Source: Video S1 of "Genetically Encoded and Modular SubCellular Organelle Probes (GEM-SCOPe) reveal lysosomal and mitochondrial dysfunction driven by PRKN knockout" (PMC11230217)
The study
The authors build a set of lentiviral fluorescent organelle markers for live imaging and apply them to human stem cell-derived astrocytes and neurons with or without PRKN, a gene linked to early-onset Parkinson's disease that encodes an E3 ubiquitin ligase associated with mitochondria.

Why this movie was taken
It compares mitochondrial transport in axons of the two genotypes. Midbrain organoids carrying the marker were placed on a plate so that axons grew out, and were imaged at about day 164 of differentiation. Green is COX8A-Emerald, a fluorescent protein targeted to mitochondria; the axons themselves are not labelled. The clips appear to run one after the other, with the genotype printed at top left: PRKN+/+ (wild type) first, PRKN-/- (knockout) later. The caption gives one image every 10 s over 1 hour, sped up 70x; the file has about 294 distinct frames, so the exact duration of each clip is unsure. No clock is visible in the two frames seen, and the direction of the cell bodies is not marked. Scale bar 25 µm.

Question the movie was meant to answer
How do mitochondria move along axons in each genotype, in which directions, how far and for how long?

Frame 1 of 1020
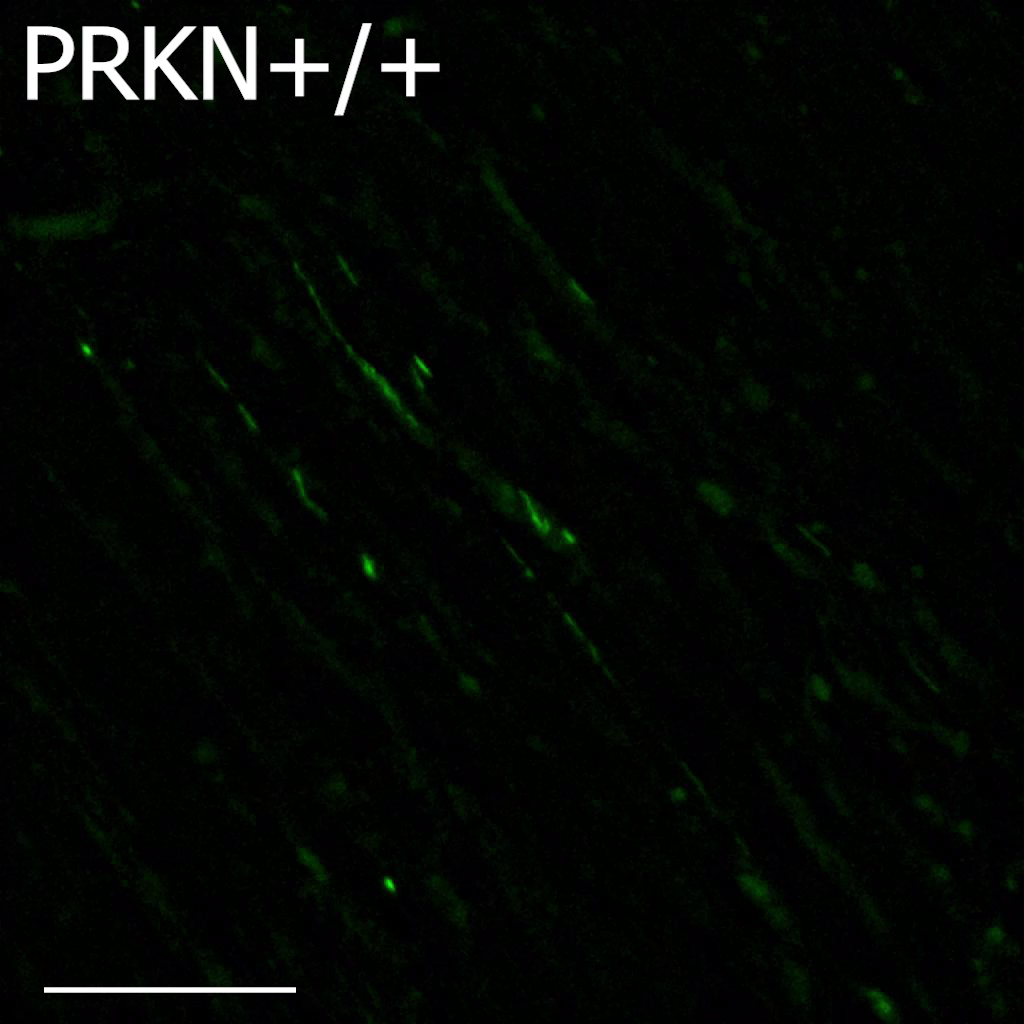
These are axons that have grown out of human midbrain organoids, carrying mitochondria that supply ATP and buffer calcium far from the cell body. COX8A-Emerald marks the mitochondria alone, so each axon's course has to be inferred from the organelles strung along it. In axons generally, microtubules point their plus ends away from the soma; kinesin-1, coupled through Miro and TRAK adaptors, hauls mitochondria outward, dynein returns them, and anchors such as syntaphilin hold many in place. Parkin, recruited by PINK1 to damaged mitochondria, ubiquitinates Miro among other targets, which in other neurons can arrest them before mitophagy. The experiment asks whether losing Parkin alters this traffic in axons not described as deliberately stressed.

The wild-type axons here run roughly parallel, since nearly all the mitochondria are elongated along one shared diagonal. Some are compact, about 1–2 µm long, others are threads of several micrometres, and one continuous stretch of roughly 20 µm is probably several mitochondria end to end or overlapping. Gaps separate many of them along the same line, while a few cluster in what may be a wider part of an axon. The dim, blurred signal probably comes from mitochondria outside the focal plane. A single frame cannot tell moving from anchored organelles, and the direction of the soma is unknown.

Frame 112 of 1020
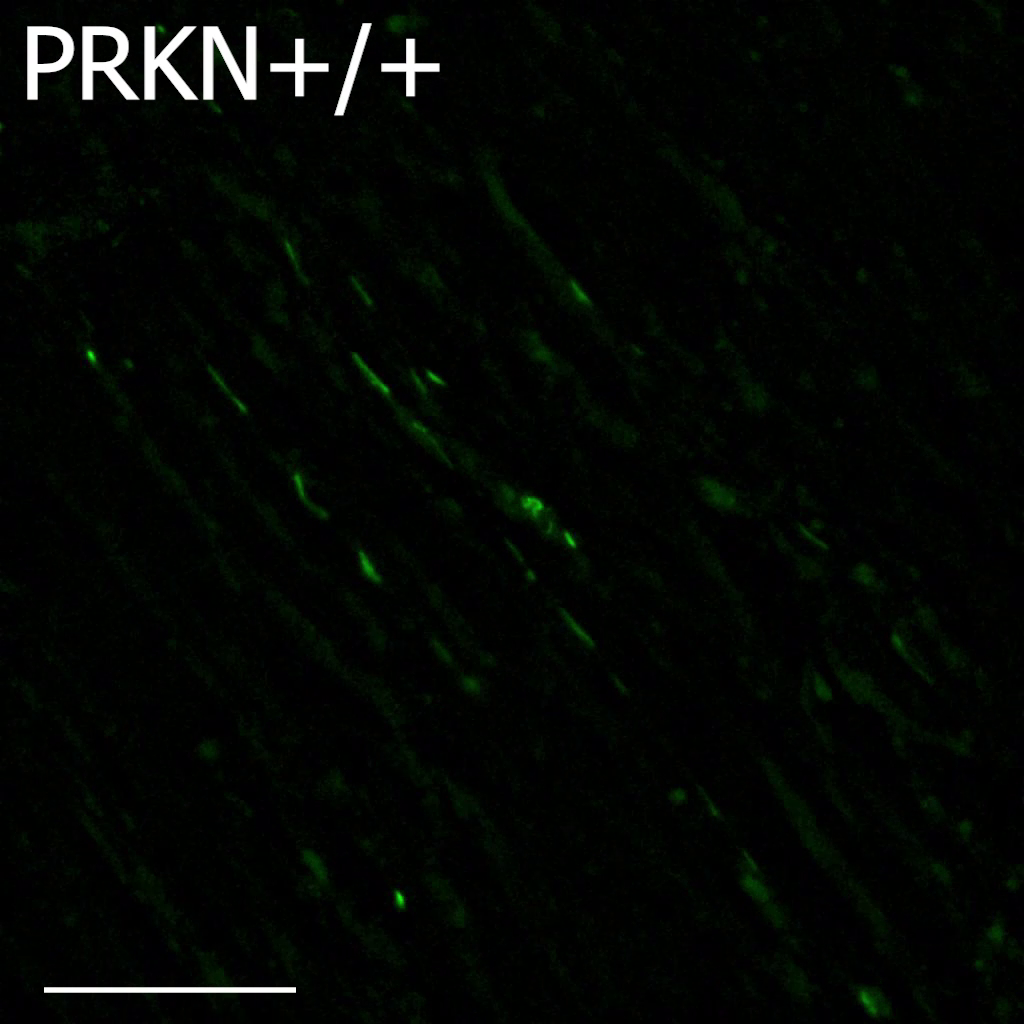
Most wild-type mitochondria here are parked, but long moves already occur: in the right-hand axons a thin rod comes in from the lower right and covers about 9 µm in roughly 70 s, near 0.13 µm/s, before meeting a resident thread. Over about 13 minutes, if images are 10 s apart, the lengthened thread then slides several micrometres farther toward the upper left. In the brightest axon, the thin upper part of the long stretch draws away toward the upper left early on, opening a gap of several micrometres, then largely stops. That supports the idea of several mitochondria end to end, although fission or a thread leaving focus could also contribute.

A short rod beside it creeps about 2 µm the opposite way, and a compact mitochondrion near the scale bar steps nearly 2 µm in that same direction, then pauses. Neighbours stay fixed, so this is not tissue drift. Both directions are therefore in use, probably powered by kinesin and dynein, but without the soma's position neither can be called anterograde. Mitochondria in the probable axonal swelling bend and curl without leaving it. Two aligned pieces in a neighbouring axon come to look like one thread, through either contact or fusion.

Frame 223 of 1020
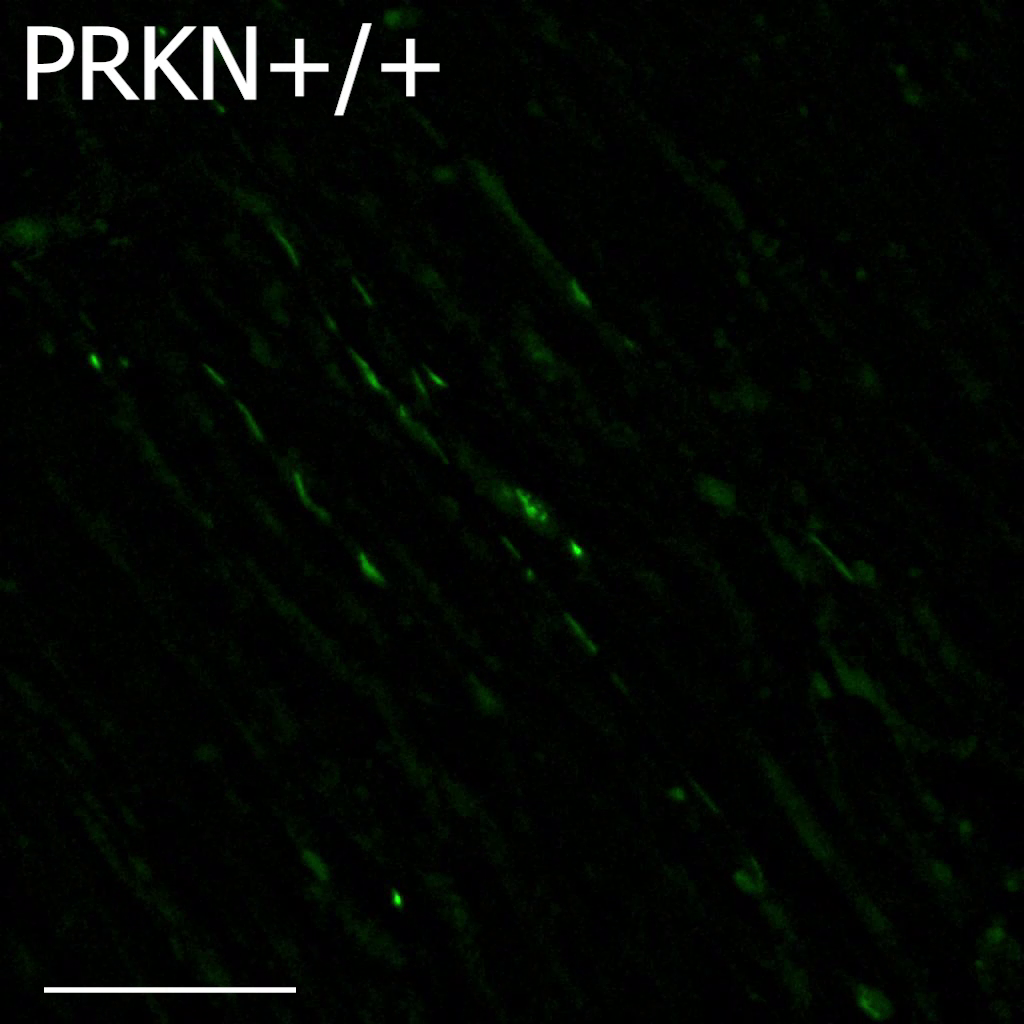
Fast traffic breaks into the slow background of these wild-type axons: in the right-hand axons a thin piece leaves a compact mitochondrion and runs about 10 µm toward the upper left in little over a minute, reaching a parked thread. Within a minute another thin piece, probably the same cargo passing through, leaves that thread's far side and covers a further 12 µm or so, at up to about 0.2 µm/s. The compact mitochondrion follows about 6 µm behind and joins the thread, which slides a few micrometres to meet it, so the longer thread there comes from an encounter, by contact or fusion. The interval spans about 13 minutes, if images are 10 s apart.

Elsewhere displacements stay at one to a few micrometres. In an axon nearer the left, a thread lengthens, and late in the interval a gap opens as its lower part advances about 2–3 µm toward the lower right, through fission or separation of two overlapping mitochondria. In the brightest axon, a thin end stretches toward the upper left and leaves a small piece about 4 µm ahead, as though pulled off.

Inside the probable swelling, coiled mitochondria compact, then spread into an elongated tangle, while a compact neighbour just outside moves about 1 µm away. Opposing motors acting on loosely held organelles probably drive this.

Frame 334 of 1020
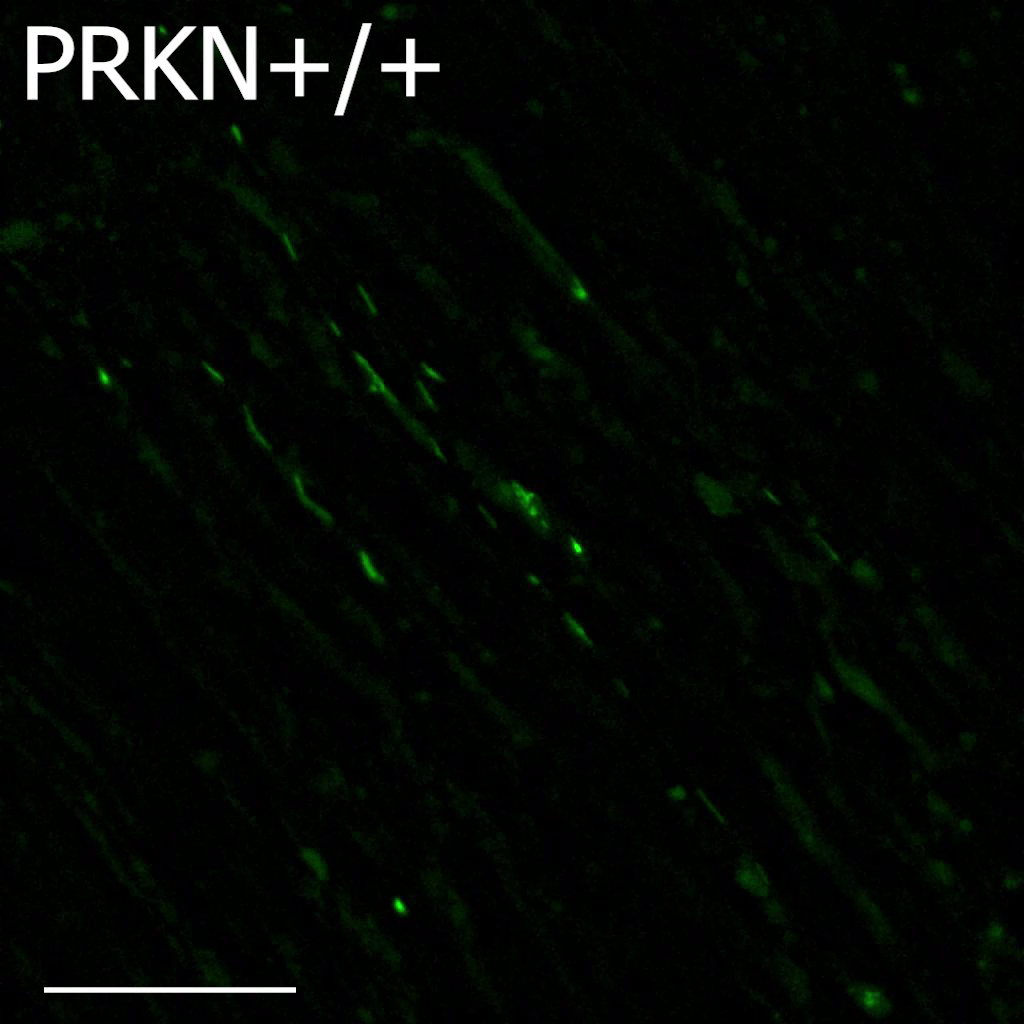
The wild-type axons keep most mitochondria parked, but in the right-hand axons the joined thread now comes apart and its pieces go opposite ways. It stretches toward the upper left and kinks, then a short compact piece heads on in that direction while a thin rod draws away toward the lower right. Opposing motors probably pull on the two parts; whether this is fission or two touching mitochondria parting after roughly 17 minutes together, if images are 10 s apart, the matrix marker cannot say.

Beside the probable swelling, a slim rod stays still for most of the interval, then late on moves about 4 µm toward the upper left in two to three minutes, as expected when an organelle engages a motor after a pause. Near the upper left, one compact mitochondrion pauses before moving almost 2 µm the opposite way, and another advances about 3 µm in that same direction.

In the brightest axon, aligned pieces now form a nearly continuous thread of about 13 µm with a small side projection, through fusion or overlap. Mitochondria in the swelling keep rearranging without leaving.

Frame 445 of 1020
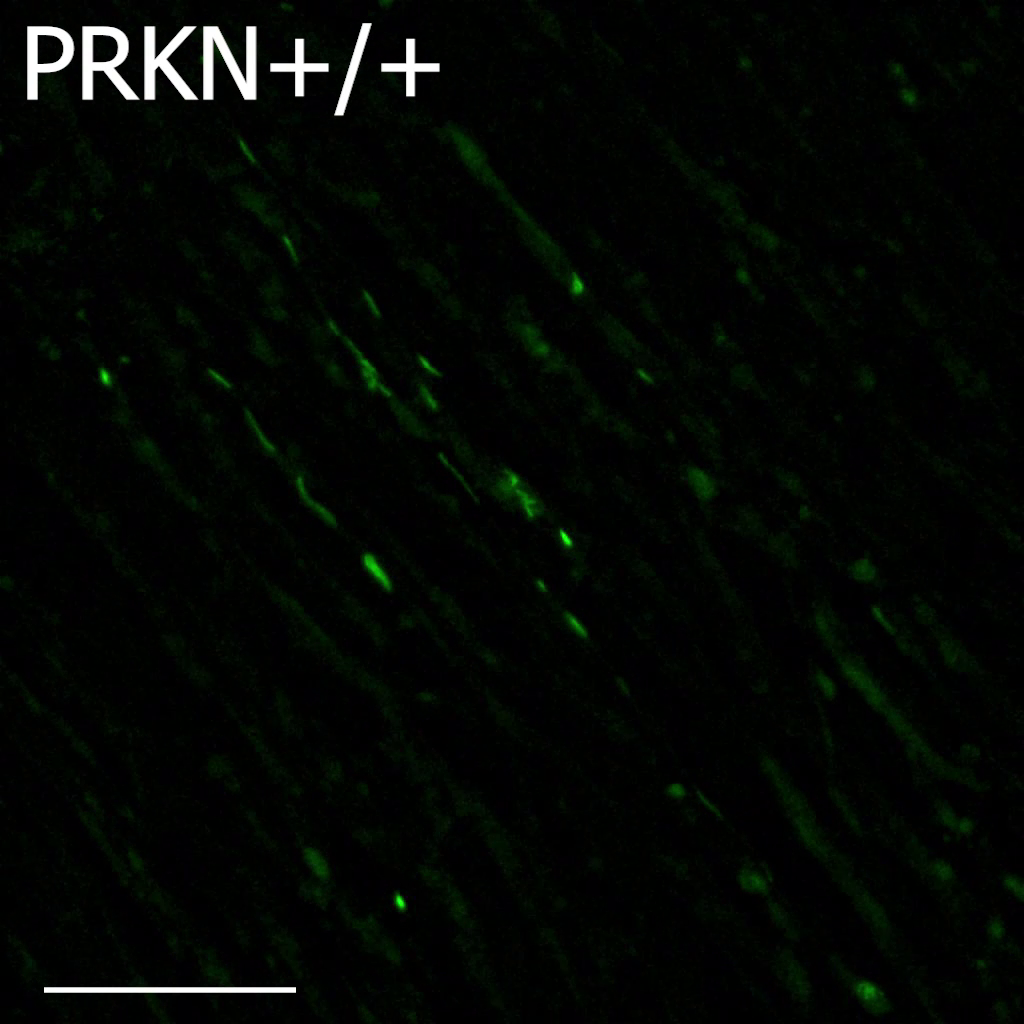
The wild-type axons now carry sustained traffic both ways along the same path: of the two pieces that parted in the right-hand axons, the thin one runs about 10 µm toward the lower right in two and a half minutes, near 0.06 µm/s, then parks. The short one travels about 17 µm toward the upper left over some 13 minutes, if images are 10 s apart. It creeps at first, reaches about 0.05 µm/s over its fastest two minutes and slows again, averaging only 0.02 µm/s, so it probably alternates motor-driven steps with pauses.

In the axon nearer the left, a thin rod moves about 10 µm toward the upper left, quickly at first and then creeping, and reaches a parked mitochondrion, which ends up thicker and brighter, through fusion or overlap.

In the brightest axon, the near-continuous thread loses its sharp lower half early on, favouring overlap or temporary contact over stable fusion. A thin thread of about 6 µm then lies below it and stays put; it may combine the slim rod with a released end. Most other mitochondria remain parked.

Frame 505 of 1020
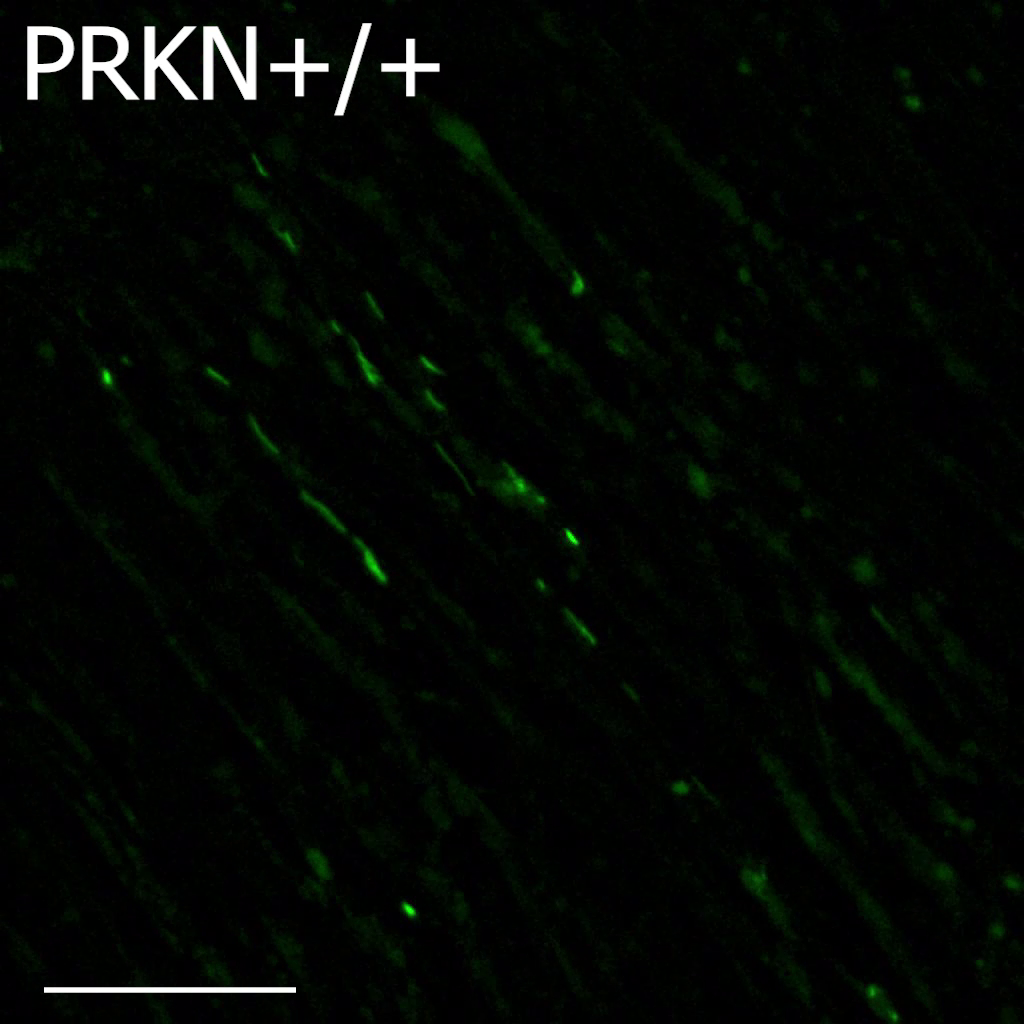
In the wild-type axon nearer the left, two mitochondria nearly close a gap of about 4 µm over roughly five minutes, if images are 10 s apart. The thread advances toward the lower right, while its thicker neighbour, the one that had thickened when the rod reached it, draws out a tapering upper end toward it. By now they look almost continuous. Motors pulling from both sides could do this, though the taper may also be the earlier rod emerging on the far side, still heading the way it was going, which would favour overlap over fusion. Contact, overlap and fusion remain possible for the new junction, because COX8A-Emerald fills both mitochondria alike.

In the right-hand axons the runner covers another 3–4 µm toward the upper left, slowing until it is nearly still, so its whole journey ends in a pause rather than at a visible partner. Elsewhere, movement stays local. The mitochondrion farthest toward the upper left shifts about 2 µm toward the lower right, the compact one near the scale bar creeps about 1 µm the same way, and a rod beyond the swelling lengthens to about 4 µm. Mitochondria in the swelling still rearrange in place.

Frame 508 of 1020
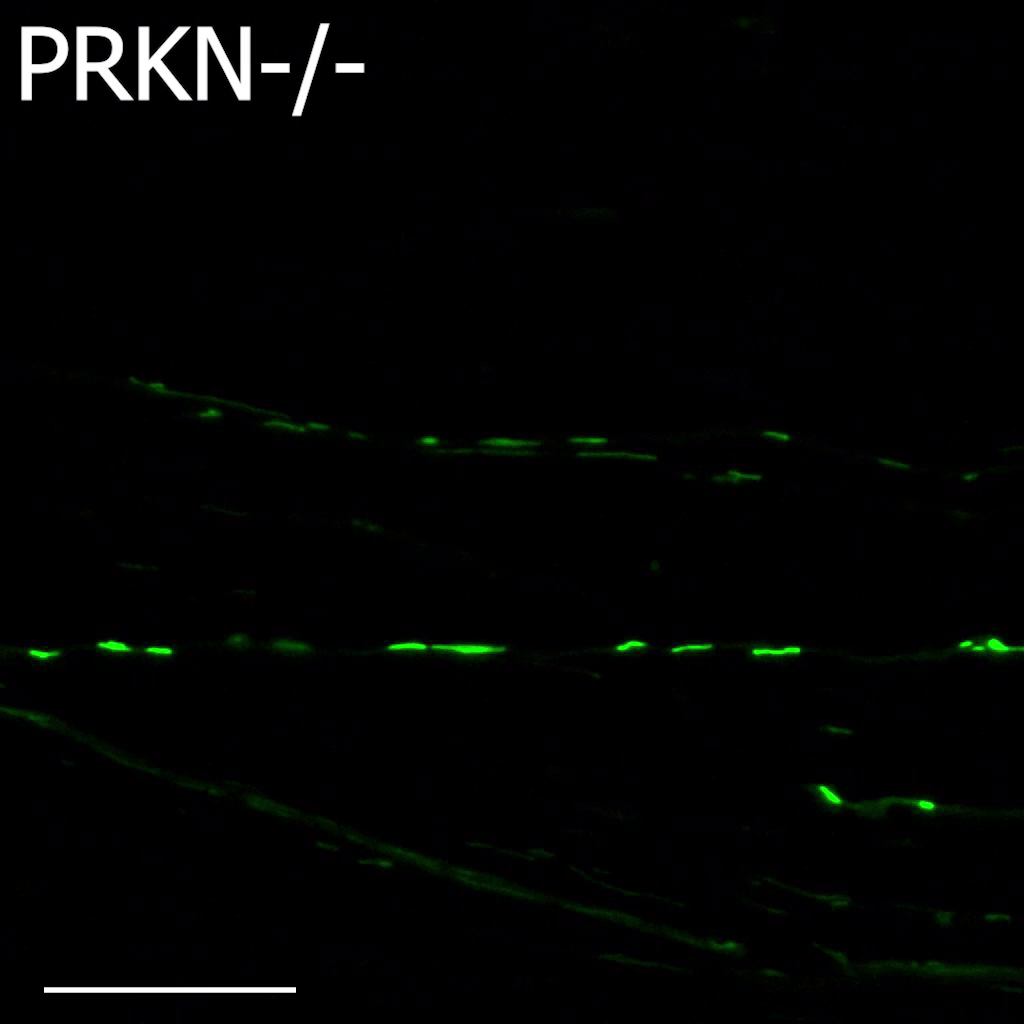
The system is now a different set of axons, lacking Parkin, so nothing that differs from the wild-type field is movement. Loss of Parkin has not emptied them: mitochondria still sit far along these processes, so some delivery took place earlier. In the brightest axon they are mostly rods 2–4 µm long, lying along the axon with gaps of up to about 16 µm. The axons above carry closely parallel rows, probably two or more bundled together. The long, dim strand below could hold very elongated or out-of-focus mitochondria, or marker left in the axoplasm.

In the brightest axon, a stretch of about 12 µm now shows a gap of roughly half a micrometre, leaving pieces of about 4 and 7 µm. Touching mitochondria parting, fission or a focus change could each produce it, and one image step, probably 10 s, cannot decide. The others hold still, too briefly to judge transport. Differences in brightness, focus and axon density cannot yet be credited to genotype.

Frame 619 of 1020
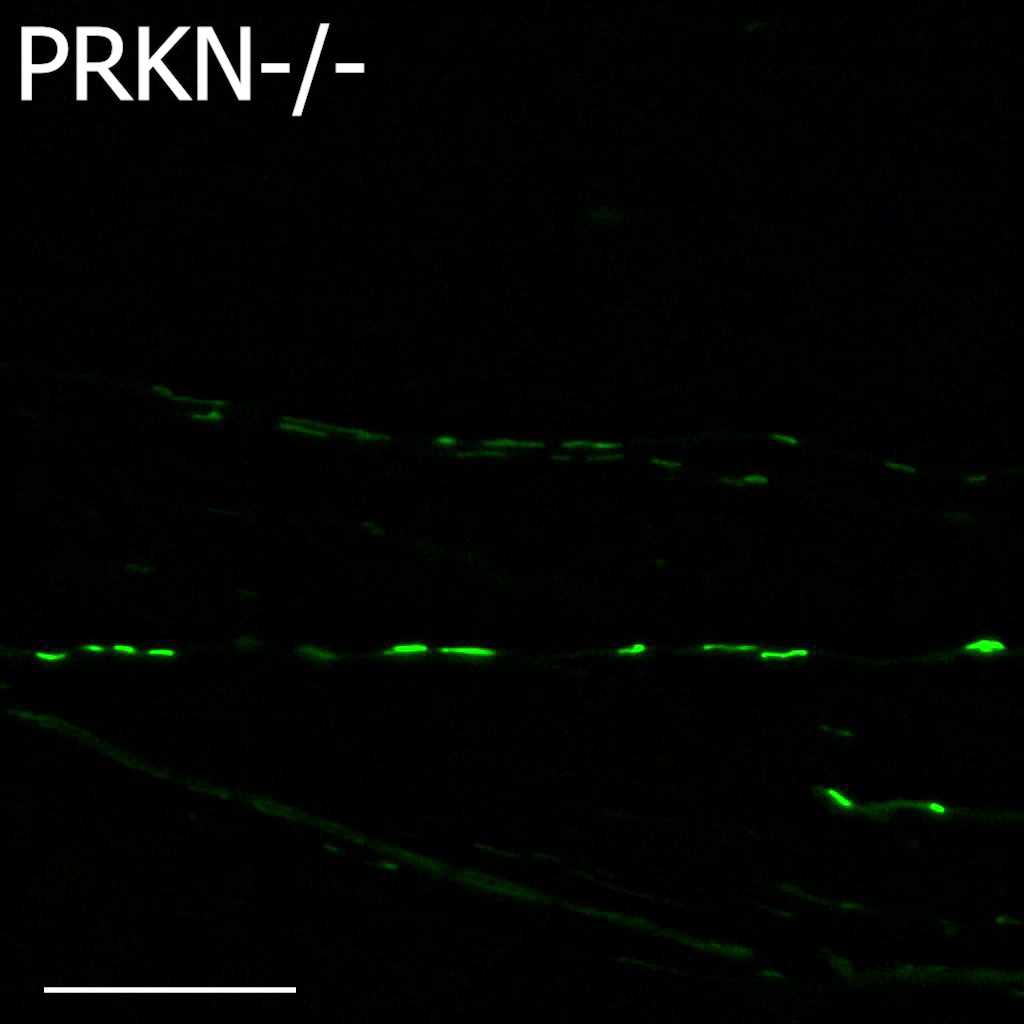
Without Parkin, mitochondria here still run, stop and reverse in the brightest axon, over about 13 minutes if images are 10 s apart. A rod enters from the left edge, slips past one parked mitochondrion and reaches the next about 10 µm on, in roughly two minutes. There their signals merge, and late on a rod separates again about 1 µm away, probably the same cargo, which favours contact or overlap. Near the end a small rod comes out of a blurred body and moves several micrometres right in under a minute, toward the long stretch.

Right of centre, a rod backs up slightly, moves about 3 µm to the right, retreats, then advances again and stretches from about 4 to 5 µm, ending beside a parked neighbour. Opposing kinesin and dynein, or a tether pulling it back, could do this; the field drifts by less than 1 µm, too little to explain it. The 12 µm stretch looks continuous again, then reopens a wider gap, favouring repeated contact or overlap over simple fission.

In the bundled axons above, the long thin thread breaks up and a piece slides several micrometres right, though focus may contribute. One field is too little for a genotype comparison.

